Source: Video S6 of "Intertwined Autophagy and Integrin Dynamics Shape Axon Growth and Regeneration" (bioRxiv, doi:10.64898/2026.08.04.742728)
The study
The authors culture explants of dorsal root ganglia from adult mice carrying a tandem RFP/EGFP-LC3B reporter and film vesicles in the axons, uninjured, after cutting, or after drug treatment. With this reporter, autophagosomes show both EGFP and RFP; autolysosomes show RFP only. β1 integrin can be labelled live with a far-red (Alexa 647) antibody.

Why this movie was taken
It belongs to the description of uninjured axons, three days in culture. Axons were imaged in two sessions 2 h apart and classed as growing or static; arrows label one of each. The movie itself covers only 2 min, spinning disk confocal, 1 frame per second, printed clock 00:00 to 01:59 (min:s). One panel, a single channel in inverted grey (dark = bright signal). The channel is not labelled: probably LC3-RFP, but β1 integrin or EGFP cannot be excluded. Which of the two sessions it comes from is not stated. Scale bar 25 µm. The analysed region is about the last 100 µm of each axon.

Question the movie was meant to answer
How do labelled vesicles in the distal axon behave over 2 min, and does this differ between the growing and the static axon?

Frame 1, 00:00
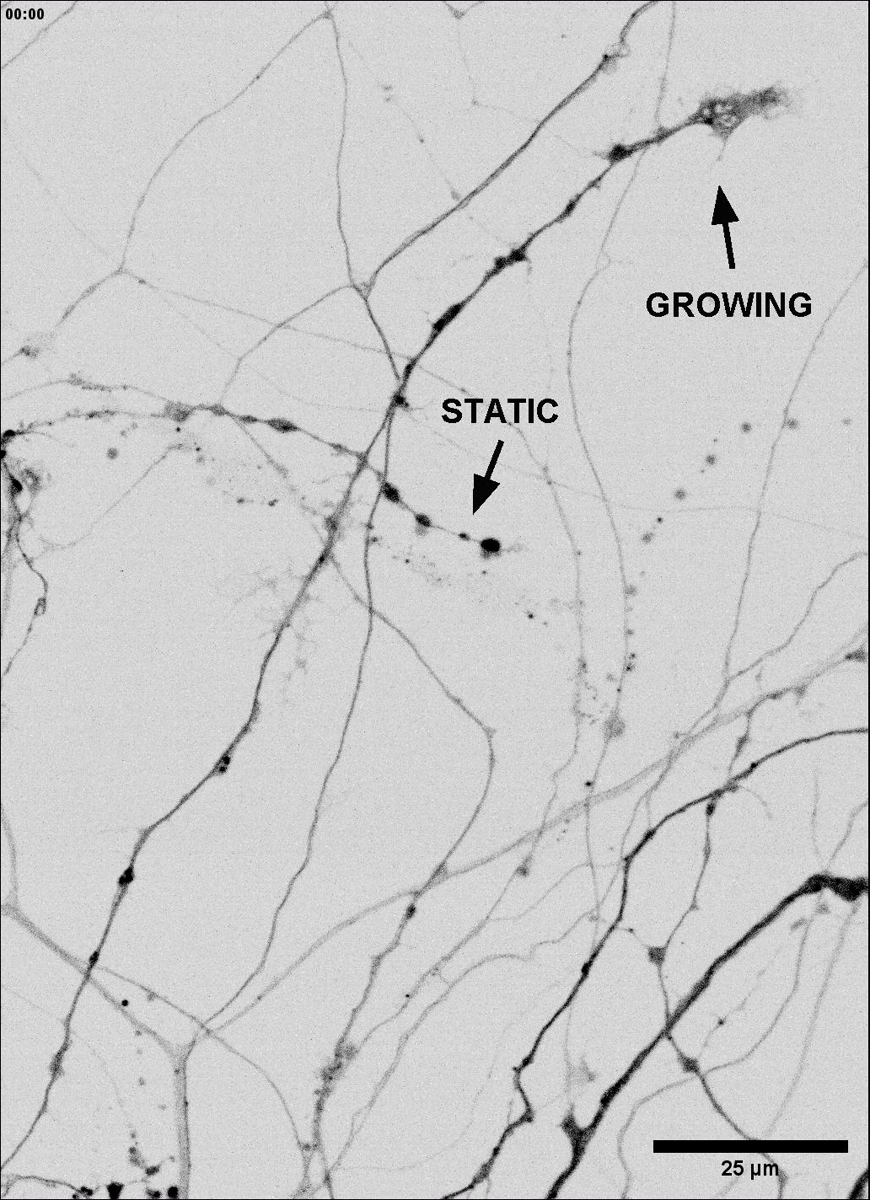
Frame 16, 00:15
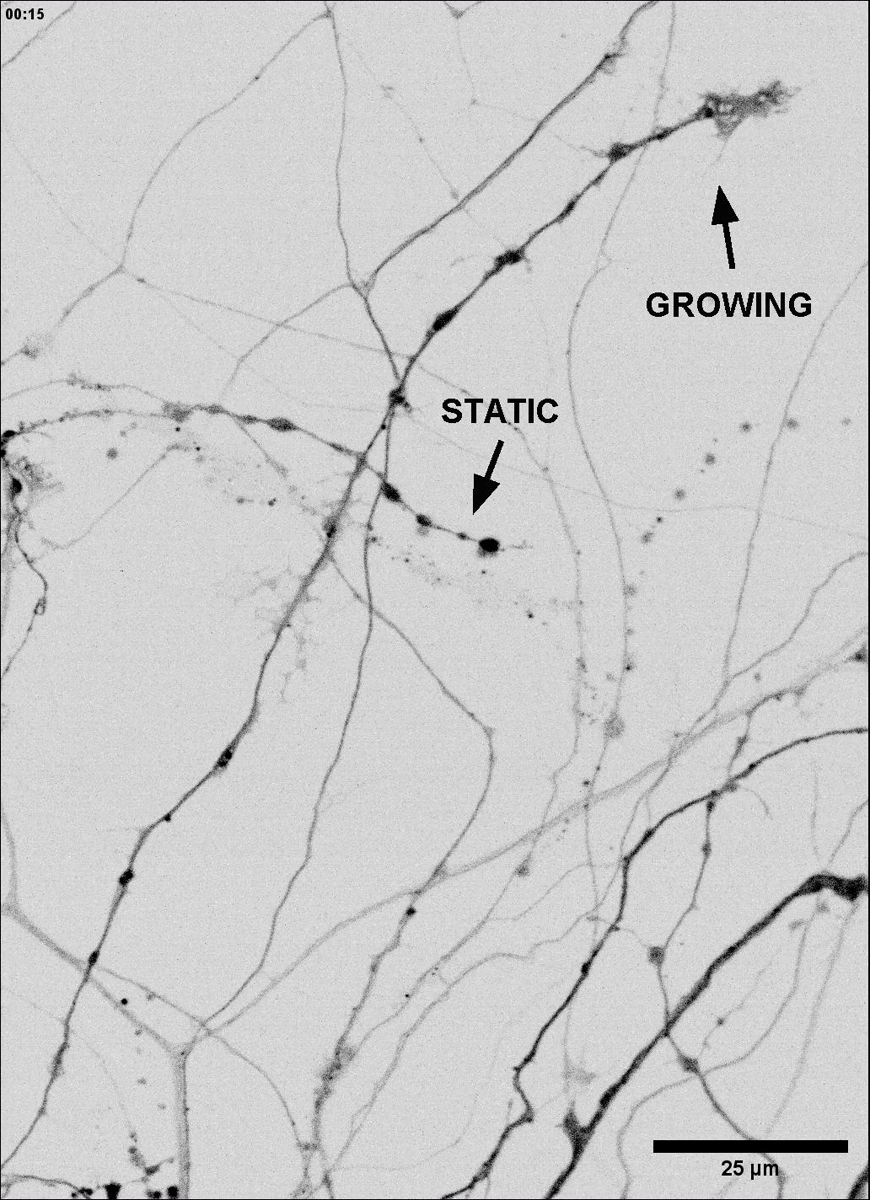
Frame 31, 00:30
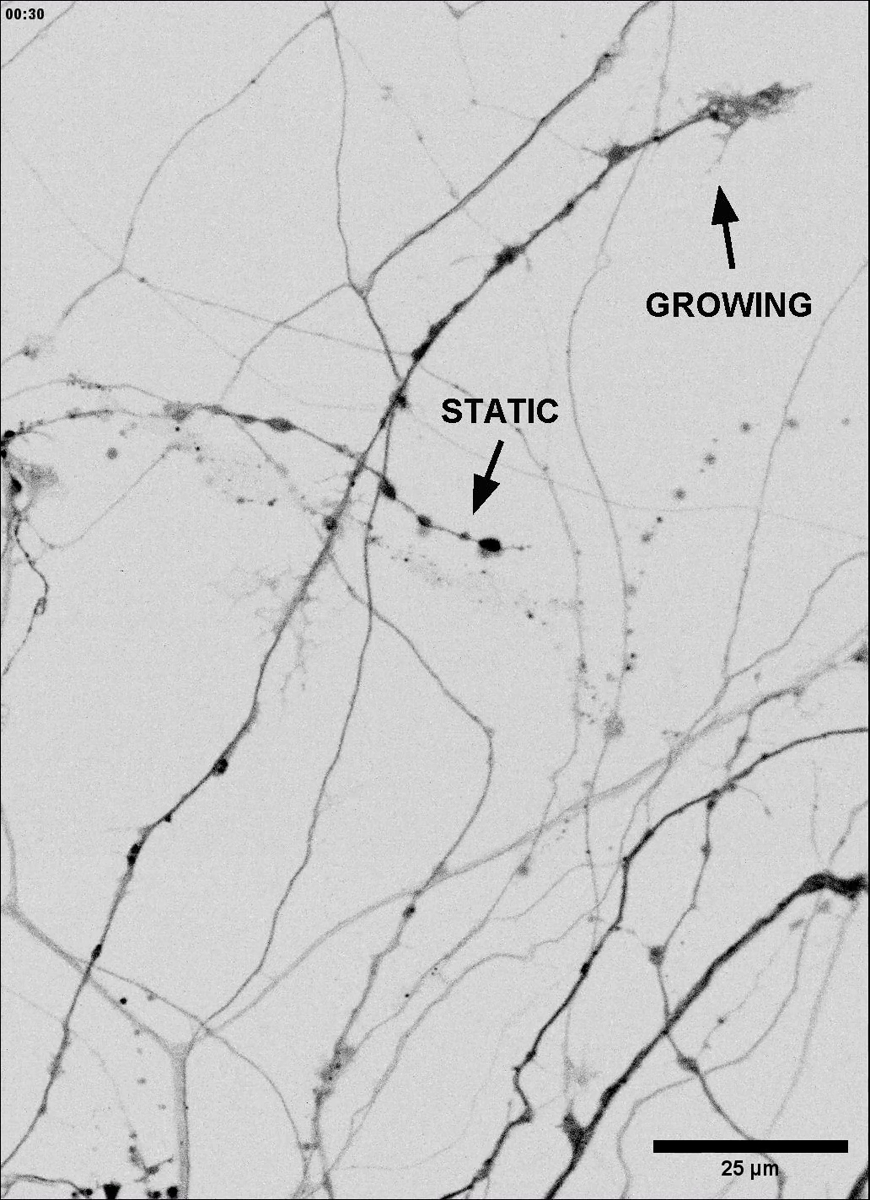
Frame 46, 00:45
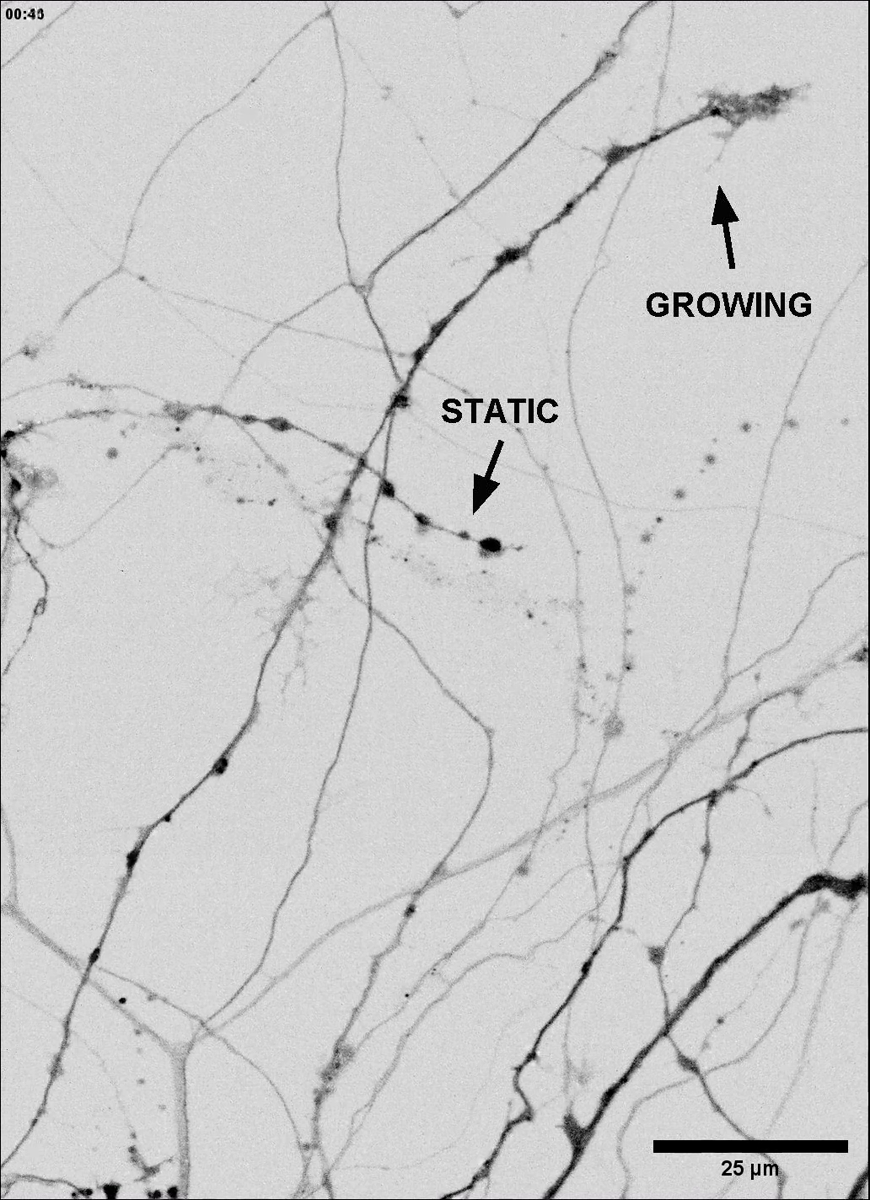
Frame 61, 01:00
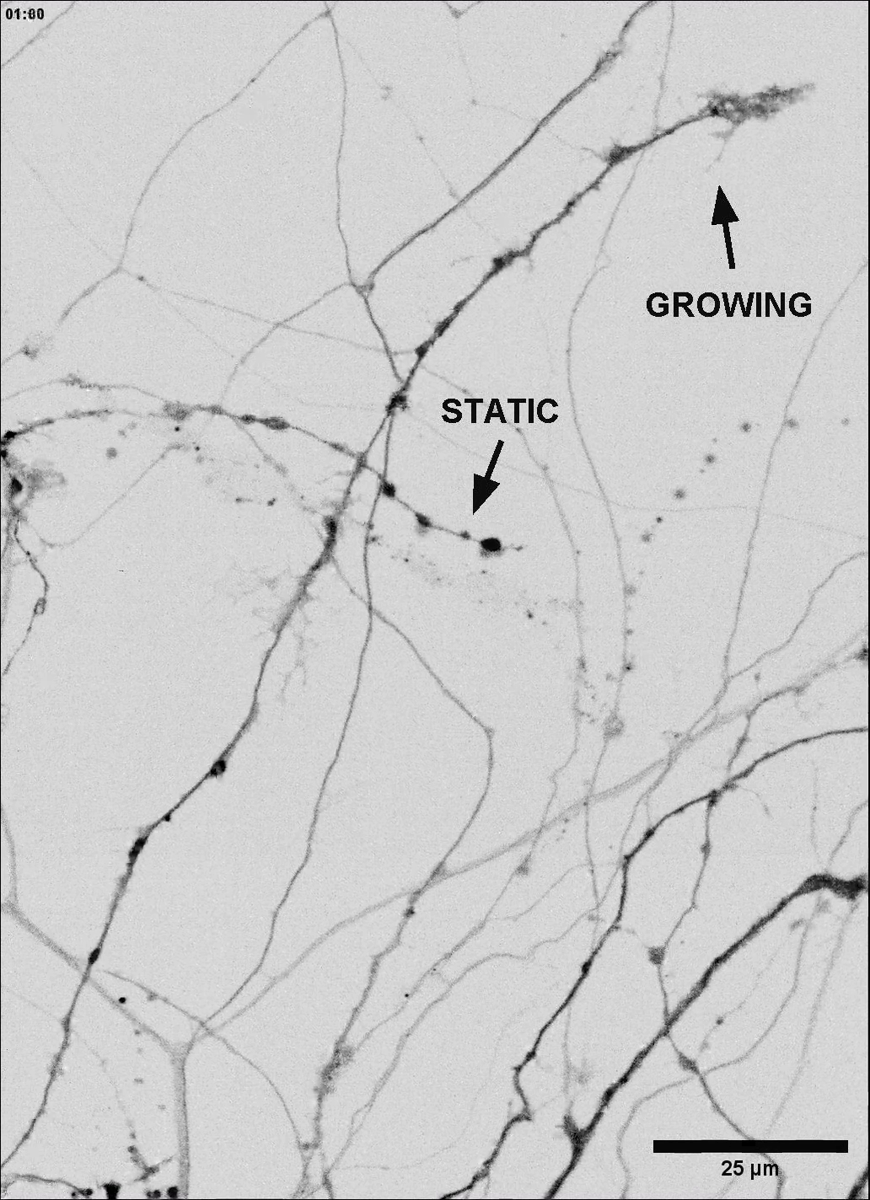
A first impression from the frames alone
A row of stationary puncta marks a path with no visible axon shaft. Seen: discrete puncta lie along a curved line without an obvious connecting shaft and hold their places while cargo moves in nearby axons. According to the notes, the companion movie shows a continuous axon on the same path. Inference: the axon retracted or fragmented and left labelled membrane at anchored sites. Fragmentation should leave dying beads. Retraction could leave adhesive footprints, as migrating cells are known to leave integrin-bearing membrane on the substrate. Either would be notable in a culture described as uninjured. A very thin, unresolved shaft is still possible.

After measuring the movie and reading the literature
Beads mark the path of a lost axon
In one nerve culture described as uninjured, one axon that was continuous at the first imaging session was, two hours later, replaced by a row of motionless beads on its old path, probably because it broke up where it lay, although retraction that sheds beads is not excluded.

What cannot be tested comes first: the two hours in which the axon vanished were not filmed, and no membrane or degeneration marker was used. How it vanished is therefore inference, from one axon in one field.

What is seen is firm. The row of beads in S6 is real: six main beads, mostly about 1 um wide, with gaps of 2.8-7.0 um, regular only over the first four. In 4 of 5 gaps there is no shaft above noise, though the faintest crossing neurite is detected; the fifth keeps a weak signal. All six hold position within about 0.13 um. Compression freezes later frames, so the early ones carry that claim.

S5 is the same field at 0 min and S6 the one at 2 h, in the RFP channel. After registration (51 of 53 tiles), six of six beads lie on the centreline of an axon that was continuous in S5, on average 0.85 px off; no random set came as close. About 115 um of it is lost within the field, down to a new granular cluster.

I favour break-up in place (about 0.7). About half of the label stays on the free stretch and five of six beads are wider than the old shaft. But this measure is soft: seven control neurites scatter from 0.43 to 2.23, and two were set aside only after inspection. The paper's own retracting axon, after cutting, also leaves two or three small aligned specks, which I had underrated; its vacated area keeps about 5% of its signal, or some 22% against a neck of equal length. Retraction with shed beads, or a mixture, stays at about 0.25. The first reader's 'retracted or fragmented' stands as a pair; the integrin-footprint idea was not testable here.

Bead-like break-up is known. Nearest opened is fragmentation of mouse DRG axons without NGF; cut zebrafish sensory axons can break up within two minutes, injured sympathetic axons form spheroids, and short cut cortical ends begin after about 1.7 h. What is left is the setting. The paper sorts uninjured axons as growing or static, yet Fig. 2A contains, without comment, one axon lost between sessions. 

No rate follows: my census failed its own control, and a second bead row was there from the start. Cause is untested; light, handling, trophic shortage or ordinary turnover would all do. Low-light filming through the gap with a membrane dye and calcium reporter would decide the process; fields left unimaged until 2 h would test phototoxicity.

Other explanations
1) Retraction leaving beads, about 0.25. FOR: the S8 retracting axon leaves 2-3 aligned specks beyond its bulb; at (453,296) a weaker spot was already in S7. New swelling at (345,1055) could be a retracted end; 115 um in 2 h, about 1 um/min, is possible. AGAINST: more signal remains here, in beads wider than the shaft. A mix of both is possible. 
2) Continuous axon too thin to resolve, about 0.04. FOR: fifth gap keeps about 5 grey. AGAINST: 4 of 5 gaps at noise while a neurite of about 10 grey is detected. An unlabelled tether is not excluded; no membrane dye was used. 
3) Debris or footprints unrelated to this axon, below 0.01: position test. β1-integrin footprint: not tested; the figure legend gives the channel as RFP, hence LC3-RFP. 
4) Artefact, below 0.01: row present in noisy frames 1-30 and in Fig. 2A; compression affects later frames only.

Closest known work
Nearest opened: PMC6399429 (passages), embryonic mouse DRG axons deprived of NGF form membrane spheroids and fragment after a late calcium rise; same cell class, same look; differs in age and in deliberate deprivation. PMC3780720 (passages): cut zebrafish sensory axons bead, then one segment goes from continuous to fragmented within 2 min; differs in being cut and in vivo. PMC7677840 (passages): short cut cortical axon ends start to fragment after a mean 1.7 h. PMC7508847 (passages): spheroids before break-up of injured sympathetic axons, also after trophic deprivation. Abstracts only, not opened: PMC11706780 (axon pearling), PMC11473597 and PMC9950420 (migrasomes on retraction fibres). Axosome shedding: from memory, not retrieved. Left as new: only the setting, one adult DRG axon lost in an unperturbed control field between the paper's two sessions.

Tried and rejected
Automatic census of lost neurites: failed its positive control. It counted the bead row as surviving ridge and the label GROWING as lost, so no number of lost axons per field is claimed. Continuity of seven control traces: 4 of 7 gap-free in both sessions; 3 show gaps, two of them already in S5, with traces near labels or arrows, so not a clean control. Whole-box intensity ratios contaminated by labels and new axons. Beads against earlier varicosities: free stretch smooth in S5, two beads lie near slight bumps at a crossing and a side twig (by eye). Bead dimming as loss of content: beads fall to 0.38-0.54, reference neurites to about 0.61, so mostly bleaching or compression; a small extra loss is not excluded. My earlier statement that the retracting axon leaves almost nothing was too strong.

